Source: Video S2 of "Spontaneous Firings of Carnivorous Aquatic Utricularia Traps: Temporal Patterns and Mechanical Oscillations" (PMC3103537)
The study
The authors keep excised leaves of aquatic carnivorous bladderworts (Utricularia inflata and Utricularia australis) in unstirred de-ionized water, without prey, and follow their millimetre-sized suction traps by time-lapse imaging for days to weeks. They record how the traps behave over time and how their shape changes. It was already known that such a trap slowly pumps water out, storing elastic energy in its walls, and that its door can open and close very quickly.

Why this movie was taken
It follows one trap of U. australis (the authors' "trap D"), about 1 mm long, to measure its lateral width over time. The projected width is used as an indicator of the trap's state of inflation. Single greyscale view, transmitted white LED light under constant illumination, no stain or fluorescent marker; wild plant material, no treatment. 250 frames, 640 by 480 pixels, covering 7 h 47 min (about 112 s per frame, calculated from the stated duration). No clock or scale bar is visible in the first and last frames.

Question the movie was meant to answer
Does the shape or width of an undisturbed trap change over several hours, and if so, with what timing?

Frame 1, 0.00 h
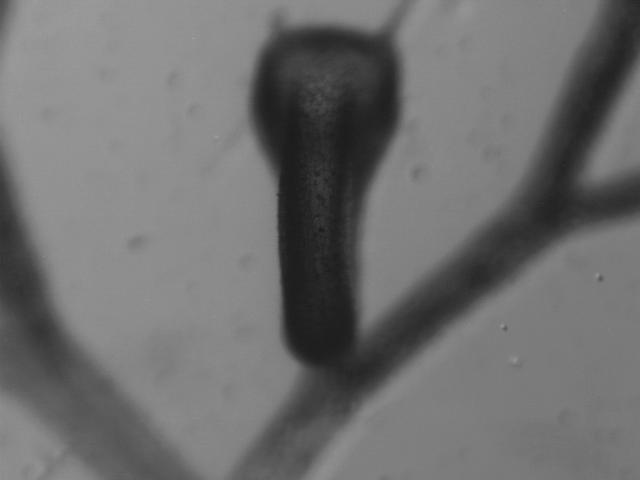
This bladderwort trap is a closed, water-filled sac, formed from part of a leaf, with flexible side walls about two cells thick and a watertight door at its mouth. The pair of antenna-like appendages at the broad end marks the mouth; the narrow body runs back from it, near the leaf segments. We look at the trap edge-on, so both side walls appear in profile and the width between them indicates how much water it holds.

From other work, glands in the wall pump water out, lowering the internal pressure and bending the walls inward like springs. When the door buckles open, usually after prey touches its trigger hairs, the walls recoil and water rushes in within milliseconds; the door then reseals and pumping resumes. Here there is no prey and the water is still, so the movie asks whether an undisturbed trap simply holds its set shape or changes, and when.

The trap now looks deflated and probably set: its body is only about half as wide as the stiffer mouth region, with the flanks drawn in just behind it. That suggests stored elastic energy, but one frame cannot show whether the trap is still pumping or has reached its limit.

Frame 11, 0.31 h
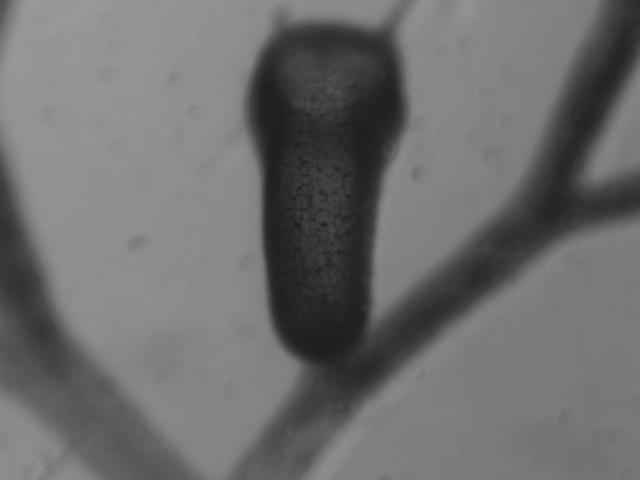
The trap has fired with no prey visible: its walls have sprung outward and it has taken in water. For the first 17 minutes or so its width held steady, so it was probably near its limit, with pumping balanced by leakage or nearly so. Then, within one frame interval (under two minutes), the body became over a third wider and the pinch behind the mouth relaxed. The mouth region widened only by about 7%, as expected of its stiffer build. The broader body face now passes more light, and its wall cells stand out.

A slow leak or a gradual halt in pumping should have widened the trap progressively. A sudden jump after a plateau instead suggests that the door buckled, opened and resealed, though the movie is far too slow to show this. Low internal pressure may have brought the door so close to buckling that a tiny disturbance sufficed; an unseen organism touching a trigger hair remains possible. If the door has resealed, the glands should now slowly narrow the trap again.

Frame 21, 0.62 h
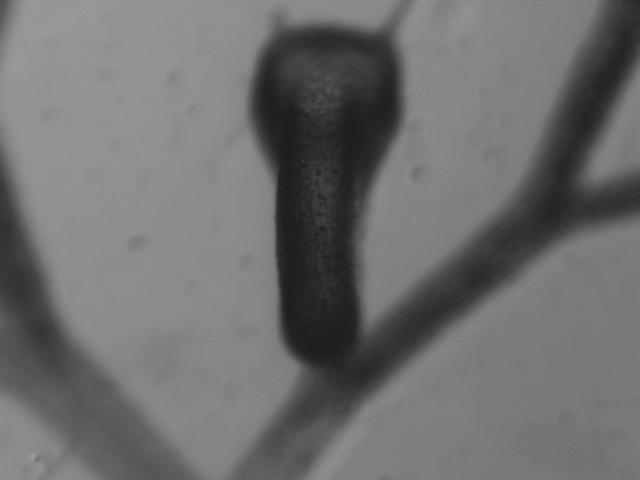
The trap is pumping itself back toward the set state, which supports the earlier reading that its door resealed after firing. Over about 19 minutes the body loses roughly a quarter of its width, steadily and without jumps, while the mouth region narrows only by about a twentieth. The flexible side walls therefore take up most of the bending, and the pinch behind the mouth returns as one flank becomes clearly concave.

From other work, wall glands use metabolic energy to move ions out of the trap and water follows, though the exact mechanism is debated. With the door shut, each bit of water removed lowers the internal pressure and stores energy in the bent walls.

The body is already close to its pre-firing width, and narrowing seems slightly slower than at first. Probably the growing pressure difference opposes pumping and increases back-leakage. It has not clearly levelled off, so the trap may not yet be fully set.

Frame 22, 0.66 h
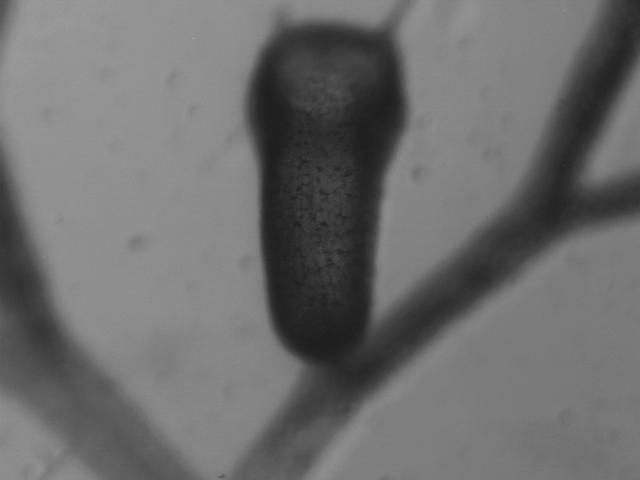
The trap has fired a second time, again with no prey visible. Within one frame interval, about two minutes, its body widens by 35-40% while the stiffer mouth region widens by only about 6%. The concave flank straightens and the wall cells stand out again, as the bent walls recoil and the trap fills. This inflow is far faster than the 19-minute narrowing before it, so a pause in pumping or a slow leak would not explain it; the door probably opened and resealed between frames.

Just before firing, the body was still a few percent wider than on the plateau before the first firing, and still narrowing. The door therefore probably gave way at slightly less suction than it had withstood then, and without a balance of pumping and leakage being reached first. Pumping itself may have brought the door to buckling, but the buckling point need not be the same each time. A repeat makes a chance touch on a trigger hair less likely but does not exclude it. Two firings cannot yet establish a rhythm.

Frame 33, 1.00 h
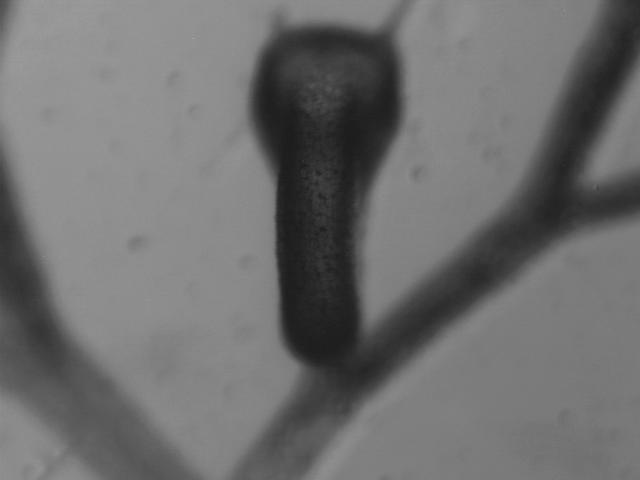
The trap is reloading after its second firing: over about 20 minutes the body steadily loses a little over a quarter of its width, while the stiffer mouth region narrows by only about 5%. This closely repeats the first recovery, so the door evidently reseals well and the glands keep pumping at a similar rate. Neither firing visibly damaged the walls or weakened the pump.

Narrowing is fastest in the first half and slows later, which supports the idea that growing suction opposes pumping and increases back-leakage. Some of that slowing may be only apparent: one flank is now hollowed, with a blurred edge beside it, probably a less bent part of the wall at another depth, so the outline may understate the water removed.

The trap is again about as narrow, relative to its mouth, as before the last firing. It has not fired yet. If pumping alone brings the door to buckling, another firing could be near, but only its timing will test this.

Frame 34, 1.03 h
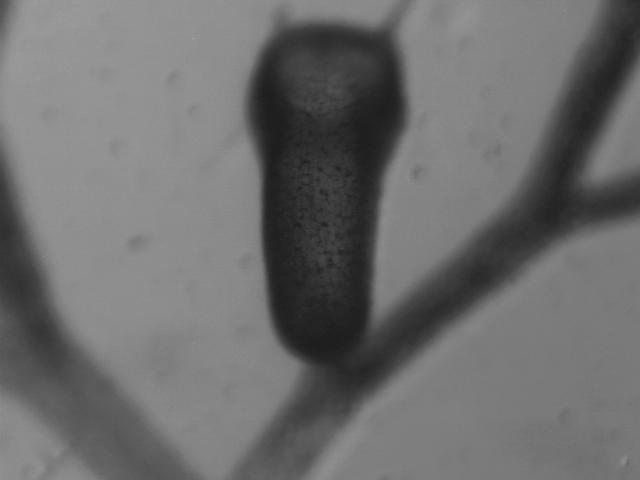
The trap has fired a third time, still with no prey visible. Within one frame interval its body widens by about 40%, the stiffer mouth region by only about 6%, and the hollowed flank springs back to a nearly straight wall. The recoil is about as large as the second, so the trap probably released a similar amount of stored elastic energy, and the door opened and resealed unseen between frames.

The timing is now informative: this firing comes about 22 minutes after the second, which itself followed the first by roughly 21 minutes. Random touches on the trigger hairs would tend to give irregular gaps. Near-equal gaps, each ending at a similar narrowness, favour an internal cycle in which steady pumping lowers the pressure until the door buckles. Pumping rate and buckling threshold would then set the period. Two intervals are still few, and traps may not stay this regular.

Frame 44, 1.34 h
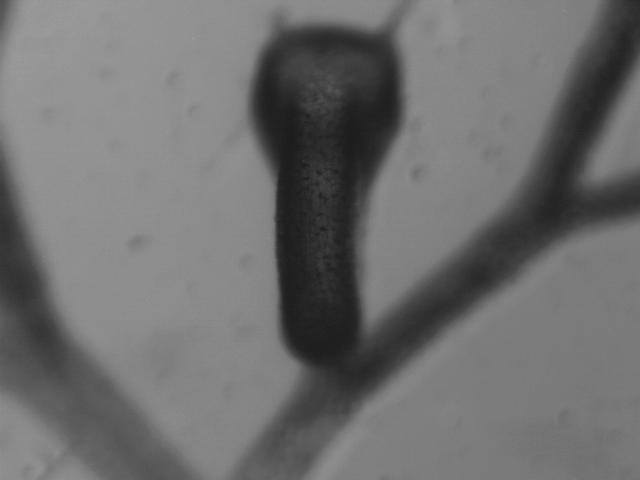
The trap is loading for a fourth time: with the door evidently sealed again, the wall glands draw water out and the side walls bend inward. Over about 19 minutes the body loses some 30% of its width and the stiffer mouth region about 6%, while the trap's length barely changes. Bending of the side walls, not shrinkage of the whole trap, therefore stores the energy.

About two-thirds of the narrowing comes in the first half, so the slowing seen before recurs, consistent with growing suction opposing the pump. The same flank hollows as in earlier cycles, and its edge blurs only late. That early slowing precedes the blurred edge, so the outline effect I raised earlier cannot explain all of it.

The trap is again near its previous firing width, without a firing or a clear plateau. If its internal cycle is regular, the door should buckle within a few minutes; a long delay would weaken that idea.

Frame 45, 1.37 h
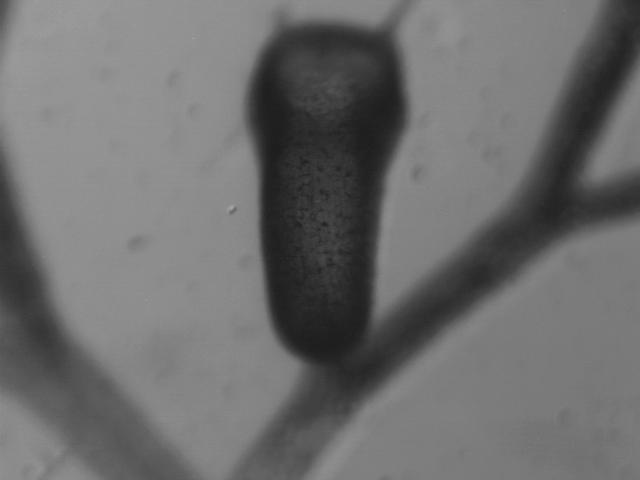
The trap has fired a fourth time, within the few minutes expected of an internal cycle. Between consecutive frames the body widens by roughly 40% and the stiffer mouth region by about 6%, as the hollowed flank recoils. The recoil is much like the last two, so each cycle probably stores and releases a similar amount of energy.

This firing comes about 20 minutes after the third, making three near-equal intervals. Such regularity strengthens the case that steady pumping repeatedly brings the door to its buckling point. A small particle has appeared beside the flank, but it lies well away from the door and nothing shows it touching the trigger hairs, so it is an unlikely cause.

Unprompted firing costs pumping energy, but each inflow could carry in small organisms or debris; this movie cannot show whether that benefits the plant.

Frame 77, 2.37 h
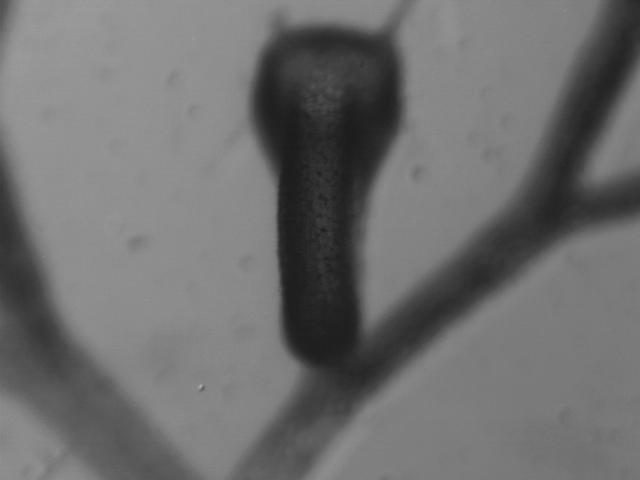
The trap has reloaded but not fired again: it now holds a set, deflated shape, and the regular rhythm has broken. After the fourth firing the body loses over a quarter of its width, most of it within 20 minutes, then stays almost constant for some 40 minutes with one flank hollowed. A firing in that time would have left it visibly wider for several minutes, and no such widening appears.

Bent walls would relax if water leaked back unopposed, so the glands are probably still pumping just enough to offset leakage. The trap is at least as narrow as before its recent firings, so one fixed suction threshold reached on schedule, the idea I favoured, is too simple. Perhaps the pump's limit lies very close to the door's buckling point, and small changes in either decide between firing and waiting. An unseen visitor that caused the earlier run and has since gone is also possible.

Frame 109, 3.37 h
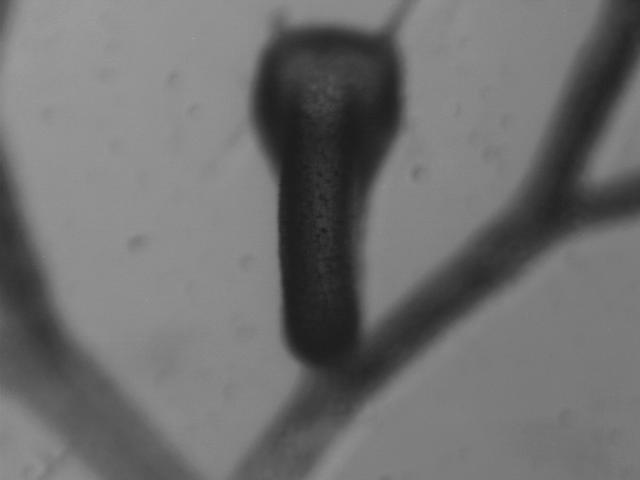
The trap stays set for a further hour without firing, so it has now held its suction for well over an hour and a half since reloading. The body's width stays the same to within a percent or two, and the same flank remains hollowed. No partly refilled shape appears, as it should for more than ten minutes after a firing.

The door and walls therefore hold a large pressure difference with no net loss of water. Continued pumping that just balances leakage remains the likeliest explanation, although width alone cannot exclude a nearly leak-free trap with its pump slowed or idle.

The long wait shows that reaching this narrowness does not by itself make the door buckle. The buckling point probably now lies slightly beyond the plateau, so that only a small disturbance or a slow change in the door could trigger firing. Small specks come and go in the water nearby without setting it off, but none is seen touching the trigger hairs.

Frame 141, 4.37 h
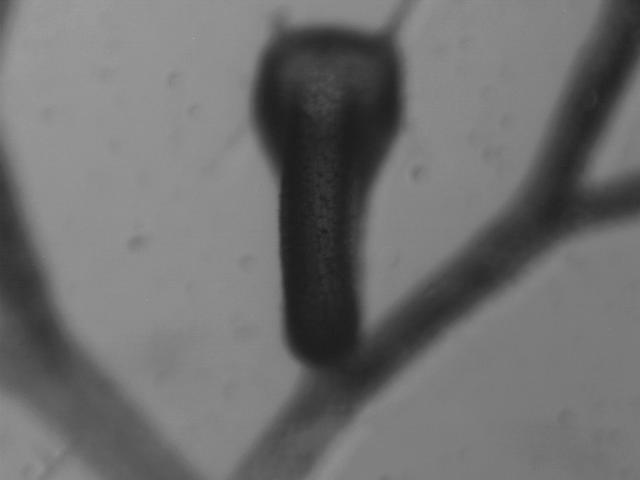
The trap stays set for another hour without firing, so it is now three hours since the fourth firing, about nine times the interval between the earlier ones. The same flank stays hollowed and no partly refilled shape appears. The early run of near-regular firings therefore looks like a burst, not this trap's permanent rhythm.

The hold is not perfectly flat. The body narrows by about 1% in this hour, and the mouth region very slightly too. That is close to the limit of what the outline can show, and a slight turn of the trap could contribute. If real, it means the pump is still gaining a little on leakage, or the walls are creeping slowly under sustained suction. A failing pump would instead let the trap widen, which it does not. The trap thus sits very near, but perhaps not exactly at, a pump-leak balance. It probably remains ready to fire, but nothing here tests whether its door would still open. Any slow change in the door that brings it closer to buckling need not show in the width.

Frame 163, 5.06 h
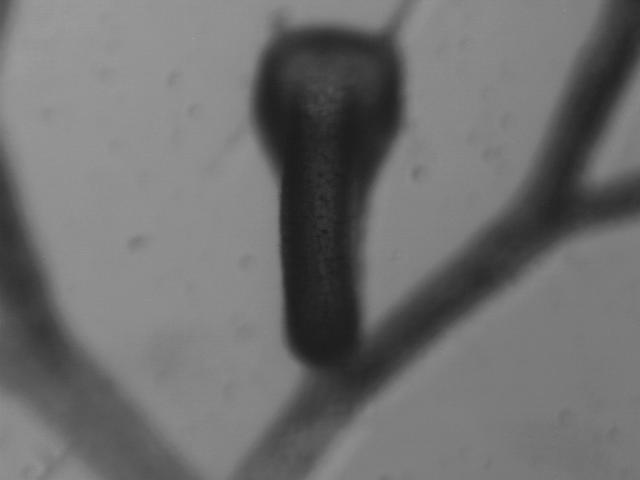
The trap stays set for another 40 minutes or so, still holding its suction without firing, so it has now waited about 3.7 hours since the fourth firing. Body width and the hollowed flank show no clear change, and no partly refilled shape appears.

A small particle or organism comes close to the flank late in this interval and is soon gone, yet the walls do not recoil. A few minutes later, two small specks lie over the mouth region, one near the base of an antenna, and they too have left by the end without a firing. Being near the wall therefore does not by itself set off the trap. From other work, the sensitive trigger hairs sit on the door; the depth of the specks is unknown, so whether either came near the hairs cannot be told. The pump-leak balance probably still holds the trap just short of buckling, but the door's readiness remains untested.

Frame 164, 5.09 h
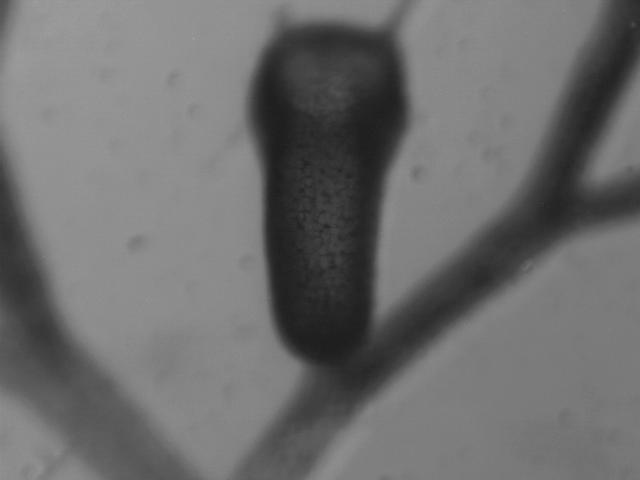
The trap has fired a fifth time, about 3.7 hours after the fourth, so its door was still able to open after the long wait. Within one frame interval the body widens by nearly 40% and the stiffer mouth region by about 6%, while the hollowed flank springs out and the wall cells stand out again. The recoil matches the earlier ones, so the bent walls lost little of their stored elastic energy during the hold, which supports largely elastic walls.

No marked narrowing preceded this firing, only the very slow creep of the hold, so the trap was at least as deflated as before the quick firings and had been for hours. Pumping steadily to one fixed suction threshold therefore does not explain its timing. Probably the trap sat just short of buckling until a small disturbance, or a slow change in suction or in the door, tipped it over. A touch on a trigger hair also remains possible: specks lay over the mouth region a few minutes before, though none is seen at the moment of firing. Gaps of about 20 minutes and now hours show that this trap's unprompted firing is irregular. Renewed narrowing would show that the door has resealed.

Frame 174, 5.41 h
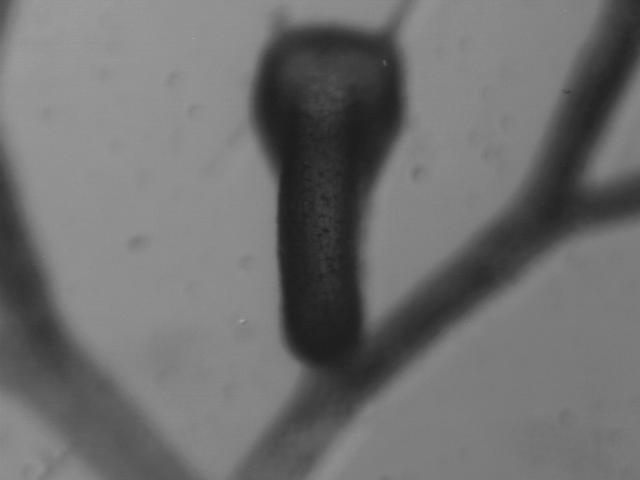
The trap is reloading after its fifth firing, so its door closed tightly again and its wall glands are pumping water out. Over about 19 minutes the body loses about a quarter of its width and the stiffer mouth region about 5%, while the same flank hollows and the trap's length hardly changes. Roughly two-thirds of the narrowing comes in the first half, as in earlier reloads, which again fits rising suction opposing the pump and driving more back-leakage.

This recovery closely matches those of the early burst, so nearly four hours under suction neither tired the pump nor visibly weakened the seal. A change in pumping rate is therefore unlikely to explain why the trap waited 20 minutes before some firings and hours before another. The difference more probably lies in how close the door sits to buckling, or in small disturbances reaching it. A small speck lies over the edge of the mouth region at the end, at unknown depth, so such a disturbance cannot be ruled out. The body is close to its usual set width but may still be narrowing; whether it fires within minutes or holds remains open.

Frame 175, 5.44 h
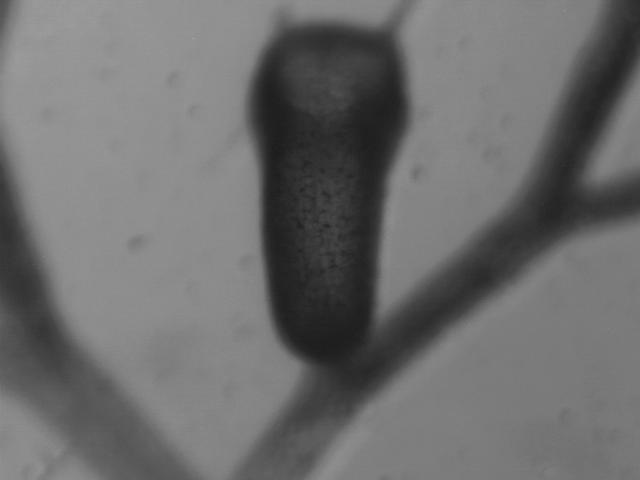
The trap has fired a sixth time, so its short firing cycle has returned straight after the long hold. Within one frame interval the body widens by about 40% and the stiffer mouth region by about 6%, while the hollowed flank springs out and the wall cells show again. The recoil matches earlier ones, so the walls had stored nearly their full elastic energy in one reload.

This firing comes about 21 minutes after the fifth, so four of the five gaps are now close to 20 minutes and one is 3.7 hours. Scattered chance touches would be unlikely to produce that pattern. More probably, the trap passes close to door buckling as pumping finishes: it either fires then or settles into a stable hold. What decides between them is unknown; small differences in how the door reseats after each firing are one guess. A visitor repeatedly touching the trigger hairs remains possible: a speck lay over the edge of the mouth region in the frame just before this firing and is gone now, but no contact with the hairs can be seen.

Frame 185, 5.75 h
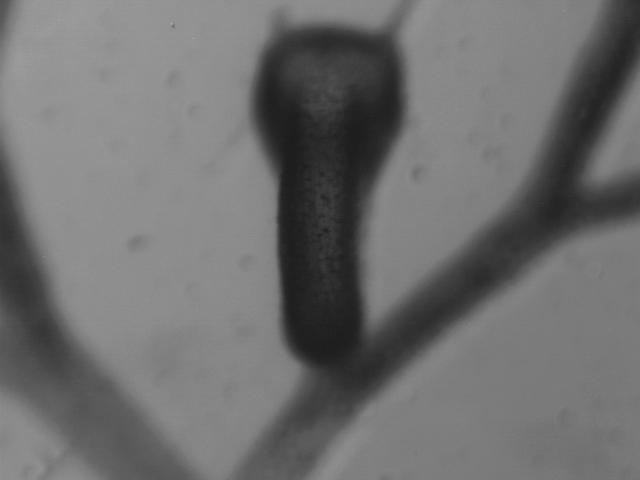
The trap is reloading after its sixth firing, so its door has sealed again and its glands are drawing water out. Over about 19 minutes the body loses roughly 30% of its width and the stiffer mouth region about 6%, while the same flank hollows. Two-thirds of the loss again comes in the first half. By the end, the body narrows at less than half its starting rate but has not stopped, so suction is probably still rising slightly.

The trap is therefore back at the point where it has either fired within minutes or settled into a hold. This reload looks like those before both outcomes, so its course gives no sign of which will follow. That fits the idea that the door's closeness to buckling, more than pumping, decides.

Small specks pass close to a flank and later near the antennae without any recoil, so particles nearby do not in themselves trigger firing; none is seen reaching the trigger hairs.

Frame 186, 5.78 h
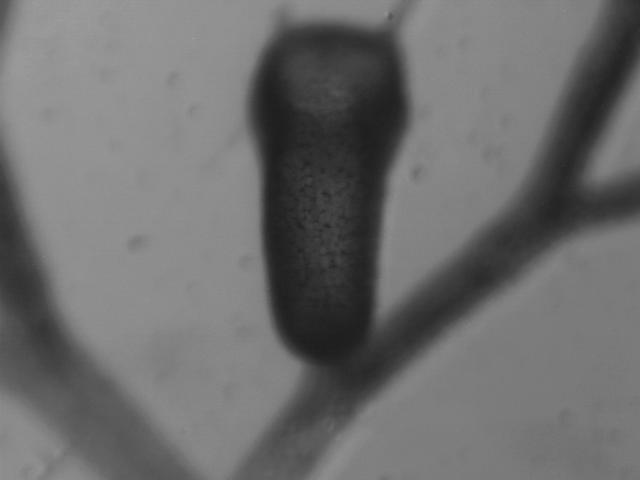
The trap has fired a seventh time, so this reload ended in firing rather than a hold. Within one frame interval its body widens by about 40% and the stiffer mouth region by about 6%, as the hollowed flank springs out. The recoil is as large as before, so repeated firing has not visibly weakened the walls or the pump.

This firing comes about 20 minutes after the sixth, making five of six gaps close to 20 minutes. That supports a tendency to buckle as pumping nears its limit, with short-cycle firings clustering into bursts. The door may stay in a slightly less stable state through several cycles, but that is a guess.

A speck now lies at the base of one antenna, so this is the third firing in a row with a speck at or over the mouth region within a few minutes of it. It could have touched a trigger hair, or been carried there by the inflow, but no contact is visible. The regular timing still favours an internal cause without excluding a visitor.

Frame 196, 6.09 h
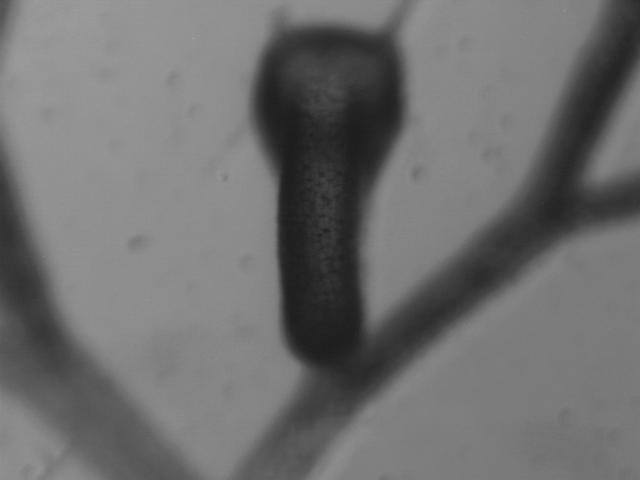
The trap is reloading after its seventh firing: its door has sealed again, and the wall glands are drawing water out. Over about 19 minutes the body loses over a quarter of its width and the stiffer mouth region about 5%, while the same flank hollows and its edge blurs late. About two-thirds of the loss comes in the first half, and narrowing ends at less than half its starting rate, again consistent with suction building against the pump. Seven firings have not visibly slowed recovery.

The speck at the antenna base soon disappears, so it was not lodged there. Other specks appear briefly near the walls without recoil; some may be drifting particles, others small swimmers. That mobility keeps an unseen touch on a trigger hair possible, but brief, scattered visits would not readily explain gaps near 20 minutes.

The trap is again near its usual firing width and still narrowing slightly. Firing within minutes would extend this burst; a plateau would mean another hold.

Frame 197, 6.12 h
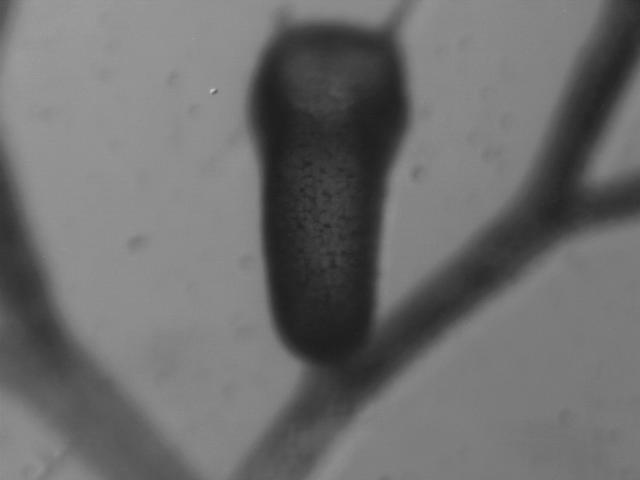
The trap has fired an eighth time, so this reload too ended in firing rather than a hold. Within one frame interval the body widens by about 40% and the stiffer mouth region by about 6%, while the hollowed flank springs nearly straight and the wall cells show again. The bent walls therefore released about as much stored energy as before, with no sign of fatigue.

This firing comes about 20 minutes after the seventh, making six of seven gaps close to 20 minutes. The trap was still narrowing slightly just beforehand, which fits pumping carrying the door to buckling before a full plateau is reached. A speck lies beside the mouth region but clear of it, so no contact with the trigger hairs is visible.

The second burst now has four firings, like the first, which then gave way to a hold. Whether that number means anything is unknown; the next reload will show whether this burst also ends here.

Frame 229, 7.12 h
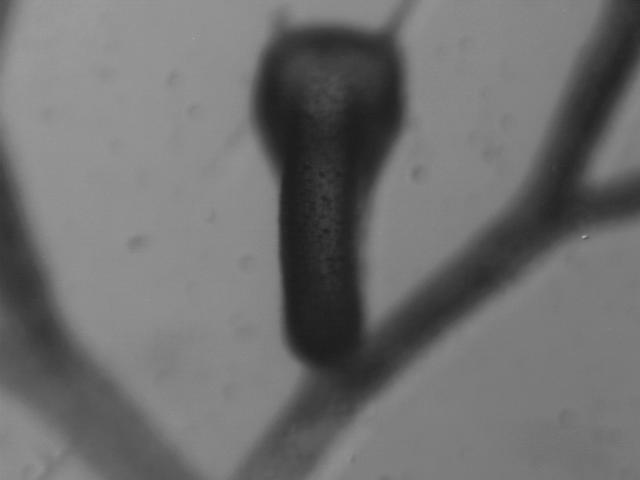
The trap has reloaded but not fired again: it has settled into another hold, so the second burst ended after four firings, as the first did. The body loses over a quarter of its width, nearly all within the first 20 to 30 minutes. It then stays almost constant for about 40 minutes, with the same flank hollowed and no partly refilled shape. Pumping and back-leakage are again probably balanced, or nearly so.

Each burst began from a plateau, ran through three quick reload-and-fire cycles, then stopped. From other work, some traps left without prey fire in just such bursts, separated by variable waits, while others fire regularly or at random (PMC4717191). One possibility is that the first firing leaves the door easier to buckle and this fades over about an hour, but that is a guess. Two bursts cannot show that four is a fixed number, and a lingering visitor could also produce a run.

Twice, late in the reload and early in the hold, a speck appears just in front of the mouth, between the antennae, yet no recoil follows. Its depth is unknown, so it may not have reached the trigger hairs.

